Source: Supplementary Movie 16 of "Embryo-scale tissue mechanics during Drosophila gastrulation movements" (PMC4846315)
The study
The authors film whole living Drosophila embryos by multiview light-sheet microscopy during early gastrulation, when the ventral mesoderm normally folds inward, and use mutants and an infrared laser to ask how different parts of the epithelium take part.

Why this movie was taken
It is one of a series in which tissue is cauterized along lines at different positions around the embryo, which can fix cells to the immobile vitelline membrane. Here the fixation is on the dorsal side. The membrane marker Gap43::mCherry (grey) shows cell outlines; laser-exposed tissue is very bright. The single panel is the embryo surface unrolled into a flat cylindrical projection: vertical is the circumference, horizontal the head-tail axis. V is ventral, LL and LR the two lateral sides, D* dorsal; the same dorsal tissue appears at top and bottom. The printed clock runs from 0.60 to 31.09 min, about 12 s per frame; its zero point is not stated. The scale bar is unlabelled, probably 100 µm.

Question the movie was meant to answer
How do the ventral, lateral and dorsal cells behave when tissue is immobilized at these dorsal positions?

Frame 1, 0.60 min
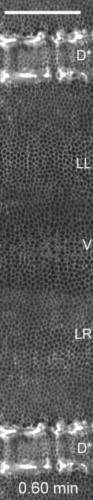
The embryo's surface is a single-layered epithelium, newly formed around a central yolk and enclosed by the rigid vitelline membrane. From other work, the ventral cells are the future mesoderm: Twist and Snail lead them to activate apical actomyosin, which shrinks their outer faces and, through adherens junctions, pulls on their neighbours as the sheet folds inward. Lateral ectoderm then moves ventrally to cover the gap, while dorsal cells stretch, so tissue all around the circumference takes part. Cauterizing dorsal tissue asks whether the furrow can form, and the flanks can still move, when part of the dorsal side cannot follow.

At this moment the epithelium is still essentially unfolded. Gap43::mCherry outlines a continuous mesh of small cells from flank to flank, with no furrow and no clear band of constricted cells at the ventral midline, so tissue-scale invagination has not begun; weak early contractility cannot be excluded. Dorsally, the laser has left two broken, very bright lines along the head-tail axis, joined by fainter transverse ones. Many cells between them keep recognizable outlines, so the damage is largely confined to the lines. Whether those lines really anchor the tissue will show only once the neighbouring cells pull on them.

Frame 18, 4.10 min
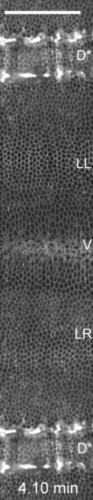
The ventral cells have switched on apical constriction, and their pull now reaches the cells beside them. Along the midline, Gap43::mCherry outlines crowd into a brighter, less resolved band, as expected when shrinking apices pack the same membrane into less surface. It starts as patches by about 2 min and joins into a band by 4 min. Some cells within it keep open apices, so constriction is uneven from cell to cell. In other work, pulsed apical myosin contracts such cells in a ratchet-like way, which probably underlies this.

The cells on both flanks of the band, rounded at first, lengthen around the circumference toward the midline. Most simply, they are being stretched through adherens junctions by stronger neighbours. No open furrow is visible yet.

Farther out, the lateral cells keep compact outlines with little displacement, and the dorsal cautery lines stay put. So dorsal fixation does not prevent constriction from starting, but the stretch is still absorbed near the midline and the anchors are barely tested.

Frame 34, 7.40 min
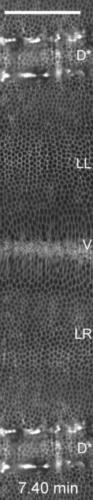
The ventral cells are finishing the constriction they began unevenly. The open apices that dotted the midline at 4 min close one after another, the last of them toward the end of the field where the band was least complete, leaving a continuous, sharper-edged strip of dense Gap43::mCherry. Some late-closing apices flatten into slits along the head-tail axis, so they lose width mainly around the circumference. In other work, this anisotropy is attributed to higher tension along the embryo's long axis, which resists shortening.

The gap this leaves is filled by the flanking cells, which become thin strips pointing at the midline. Stretch is strongest beside the band and fades over several rows, as expected if the pull passes from cell to cell.

The lateral cells still keep compact outlines and the dorsal lines hold their place, so ventral contraction is being met by local stretching. The band's blur could include early inward bending, but no open groove is visible.

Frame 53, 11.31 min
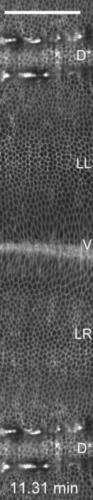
The constricted ventral cells are probably beginning to leave the surface, moving from contraction into inward bending. Their strip of dense Gap43::mCherry narrows and smooths, most clearly after about 10 min, and loses its remaining resolvable apices. It thins first at the end of the field that closed earlier and stays broader and more textured at the late-closing end, so the lag in constriction carries over into this step. Further apical shrinkage alone could also narrow the strip, and with no open groove visible, tilting or sinking remains an inference.

The flanking cells are drawn toward the midline while staying elongated, and rows that were nearly round on the right flank become oval after moving about one and a half cell diameters. Stretch is thus reaching farther from the midline, as expected if the first rows can no longer supply all the surface needed.

The mid-lateral cells remain compact and nearly still. The tissue next to the cautery has instead crept dorsally since the start, by about half a cell on the left and one cell on the right, away from the furrow. An uncauterized embryo of the same study does this too, so it need not be a wound response. The main cautery fragments do not shift, but toward the late-closing end the left-side line fades and cell outlines become recognizable there, so anchoring along that stretch is uncertain.

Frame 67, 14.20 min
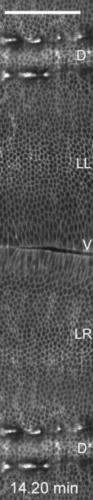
The ventral mesoderm now folds inward, confirming the bending that was only inferred at 11 min. A thin cleft appears inside the strip of constricted cells by about 12.3 min and deepens into a dark groove along most of the midline within two minutes, far faster than the preceding constriction. The dense Gap43::mCherry strip vanishes as the groove opens, so those apices have probably dropped below the imaged surface layer; the dark line is a fold, not a tear. The late-closing end again lags, staying pale until about 13 min.

The flanking cells now reach the groove's lips as long, thin strips, most clearly on the right flank, and are probably being drawn toward the fold. In other work, rapid internalization also involves shortening of the mesodermal cells, which this surface view cannot show.

The lateral ectoderm starts to move with the fold. Cells on both flanks shift ventrally by roughly half to nearly one cell diameter since 11.3 min, while tissue beside the dorsal cautery stays where it was. The movement therefore fades toward the anchors, and the tissue in between must begin to stretch, although its cells still look compact. Fixation at these positions does not prevent furrow formation. In other work, anchoring lateral ectoderm to the vitelline membrane does block it (PMC9081377), so the position of the anchor matters.

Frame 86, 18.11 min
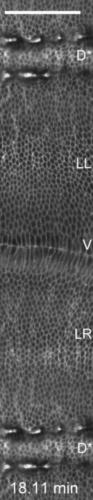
The ventral mesoderm has been taken inside, and the two flanks now meet over it. The groove closes like a zipper from one end of the field to the other: only about half remains open by 15.4 min, almost none by 16.3 min, and a thin Gap43::mCherry line then marks the seam, probably the closely apposed membranes of the two lips. Cells beside the seam stay elongated around the circumference, so closure does not immediately release their stretch.

The lateral cells, which began to shift as the groove opened, now move ventrally in earnest: about 1.5 to 2.5 cell diameters on both flanks since 14.2 min. They continue after the groove has closed. Probably the near-ventral rows can no longer supply all the surface needed, so the pull reaches farther out.

The surviving cautery fragments do not move, and tissue just beside them shifts by less than half a cell. The dorsolateral tissue between them and the moving flanks has therefore lengthened around the circumference by about 20% since the start. This is the first real test of the anchors, and along most of their length they hold. Dorsal fixation thus permits both furrow closure and substantial lateral movement, paid for by stretching of dorsolateral cells.

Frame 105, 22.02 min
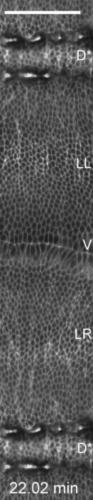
The ventral mesoderm stays covered, and the lateral ectoderm keeps converging on it. Lateral cells on both flanks move another 1 to 2 cell diameters ventrally, about as fast as during closure, so their movement is not tied to the open groove alone. The left lateral cells also shift by about one cell diameter along the embryo toward the late-closing end, a first axial movement that right lateral cells do not yet share.

The seam persists as a thin Gap43::mCherry line. Cells beside it are still elongated around the circumference, but some on the right flank now look shorter and broader, so they may be starting to relax.

On both flanks, neighbouring lateral cells line up their membranes into bright streaks running around the circumference, strengthening gradually from about 19 min. The streaks could mark tissue under circumferential tension between the moving flanks and the dorsal anchors. They could also be early junctional alignment for germ-band extension, in which, from other work, polarized myosin shortens junctions of this orientation. No neighbour exchange can be followed here to decide between them.

Dorsolateral tissue has now stretched by about a third around the circumference, and cells between the two cautery lines begin to lengthen as well. Dark margins about one cell wide appear beside parts of the lines, and one fragment starts to tilt toward the right flank. The anchors still hold, but under visible load.

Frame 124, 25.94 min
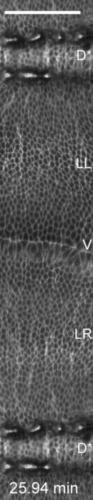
The ectoderm keeps converging after closure, and the load reaches the dorsal anchors. Lateral cells on both flanks move a further 1 to 1.5 cell diameters ventrally. Left lateral cells continue toward the late-closing end by over half a cell, and ventrolateral right cells now join them, so a modest head-tail flow is present on both flanks.

On the right flank, the band of strips beside the seam gets shallower and its outer rows show broader, rounder outlines. This supports the partial relaxation suggested at 22 min, as expected once the internalized mesoderm pulls less strongly, although the innermost cells remain elongated. The seam stays closed as a thin, slightly more uneven Gap43::mCherry line.

In the lateral ectoderm, the circumferential streaks turn over individually. On the left flank one shortens to a small spot while others sharpen nearby, and on the right flank diffuse streaks condense into short, bright segments by about 24.7 min. Static stretching between seam and anchors would not readily explain this mixture, so local junction remodelling, perhaps early germ-band extension, becomes more likely. However, neighbour exchange cannot be followed.

The cautery fragments stay in place apart from the tilting one, displaced by about half a cell. The tissue beside them no longer does: it shifts ventrally by about one cell on the left and up to one and a half on the right, and the dark margins widen to one to three cells on the left. That tissue is tearing free, thinning or sinking from the surface layer; which of these cannot be told. Stretch farther out stops growing meanwhile, as expected if the edge is giving way.

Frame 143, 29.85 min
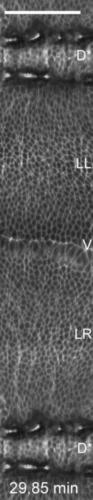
The lateral ectoderm is probably in early convergence and germ-band extension, while the sheet pulls away from the dorsal cautery. On the right flank, short Gap43::mCherry-bright junctions and their neighbours drift together, roughly one cell diameter toward the late-closing end; the left flank, which started earlier, moves about half as far in this interval. Axial movement fades close to the right dorsal line. The cue could be local or passive: in other work, the invaginating endoderm also pulls the germ band along the axis (PMC4636290), and I cannot follow neighbour exchange.

Ventral movement shows the opposite pattern. It is largest near the dorsal lines, about 1.5 to 2.5 cell diameters, and smaller near the seam. The dark margins beside the lines widen to two to three cells on both flanks. Dorsolateral tissue is therefore no longer held at the lines' edges; it has torn, thinned or sunk there, and the fixed fragments stay behind. Cells between the two lines have also lengthened around the circumference, by about half toward the late-closing end and less at the other.

The streaks turn over: the long one on the left flank has largely broken up shortly after 28 min, while others strengthen nearer the dorsal line on the right. Those could reflect tissue that remains taut.

The seam stays closed but becomes more beaded, and has slid one to two cells toward the left flank since closure. Beside its late-closing end, cells remain elongated and fan into a curved patch, so relaxation is uneven.

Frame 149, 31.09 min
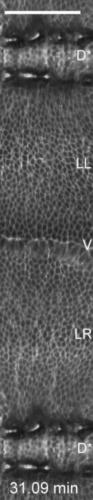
The lateral ectoderm keeps flowing, and the dorsolateral sheet keeps drawing away from the cautery. On the right flank, individual Gap43::mCherry-bright junctions move steadily with their neighbours toward the late-closing end, by nearly half a cell diameter in just over a minute, and by about as much toward the ventral midline. Bright junctions on the left flank move much less. Nearest the right dorsal line, axial movement almost stops, but ventral movement is fastest, about one cell diameter, so the streaks there are carried ventrally rather than held. This fits early convergence and extension along the flank, with dorsal tissue being pulled after it. A paired set of bright junctions travels together without visible exchange, so passive drag remains possible.

Beside the closed seam, some right-flank cell borders sharpen into thin streaks pointing at the midline, mainly after about 30.5 min, while the seam fades unevenly. Relaxation there is incomplete, and renewed local pulling or junction remodelling could explain the streaks.

The cautery fragments stay in place, now bordered by dark margins two to four cells wide, widest beside the tilted fragment on the right. Fixation thus holds the lines themselves, but no longer the cells next to them. With dorsal tissue cauterized at these positions, ventral cells still constrict and internalize, near-ventral cells stretch, lateral cells travel about five to seven cell diameters ventrally over the movie, and dorsolateral cells stretch before separating from the lines' edge.

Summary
The early embryo's epithelium works as one connected sheet: ventral mesoderm generates pull, junctions pass it on, and neighbouring tissue supplies the surface lost as the mesoderm folds inward. From other work, apical actomyosin under Twist and Snail drives this. At 0.60 min the sheet was unfolded, with dorsal cautery in place. Ventral apices constricted unevenly, forming a dense Gap43::mCherry band by 4 min and a continuous one by 7.4 min, while flanking cells stretched toward the midline. A groove appeared at about 12.3 min, deepened within two minutes, and closed progressively along the head-tail axis by about 16.3 min. Lateral cells began moving ventrally as the groove opened, covered about 1.5 to 2.5 cell diameters between 14.2 and 18.1 min, and kept going to a total of about five to seven. Dorsolateral tissue stretched by about 20% by 18 min and a third by 22 min. From about 22 min dark margins opened beside the cautery lines and the adjoining tissue moved away ventrally. Lateral junctions formed transient circumferential streaks, and lateral cells flowed along the head-tail axis, first on the left flank and then on the right, probably as early germ-band extension. The cautery fragments stayed in place except for one that tilted by about half a cell.

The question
The movie answers this largely. With dorsal tissue immobilized at these positions, ventral cells still constrict (7.40 min), fold inward (14.20 min) and are covered by a closed seam (18.11 min). Near-ventral cells stretch strongly, and lateral cells move far toward the midline (14.20 to 31.09 min). Dorsolateral cells stretch between the moving flanks and the fixed lines until their edge gives way; cells between the lines also lengthen. Free movement of the cauterized dorsal tissue is therefore not required for the furrow. In a companion movie with cautery on both lateral sides, ventral cells constrict but no furrow forms in 40 min and the band later relaxes; other work also reports that anchored lateral ectoderm blocks invagination (PMC9081377). So lateral tissue must be free to move, while dorsal tissue need not be. Compared with one uncauterized embryo of the study, folding takes a similar time and lateral cells travel about as far, but at roughly half to two thirds of the peak speed. With single embryos and unstated temperature, that slowing cannot be assigned to the anchors. The fixed fragments support attachment without proving it, and one stretch of the left line faded early.

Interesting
First, one end of the field, probably posterior because late flow runs that way, lagged in constriction, groove opening and closure. The uncauterized embryo also closes later toward its ends, so position along the axis may explain it rather than the cautery. The lag is clear, its cause uncertain; imaging myosin with cell outlines in fixed and unfixed embryos would test it.

Second, the tissue beside the dorsal lines separates from them only several minutes after the furrow closes, while farther-out stretch stops increasing. Tearing, thinning, sinking from the imaged layer or a wound response could explain the dark margins. The separation is clear, the mechanism not; cross-sections at the lines would show whether the sheet is broken. The flanks also differ: axial flow starts on the left, strips beside the seam are longer on the right, and the seam slides one to two cells leftward, perhaps from unequal anchoring or embryo rotation.

Third, the lateral streaks break up and reform. They may be junctions under polarized myosin tension rather than passively stretched membrane. The turnover is fairly clear, the mechanism a guess; myosin imaging, laser cuts of single junctions, and cell tracking for neighbour exchange would distinguish these.

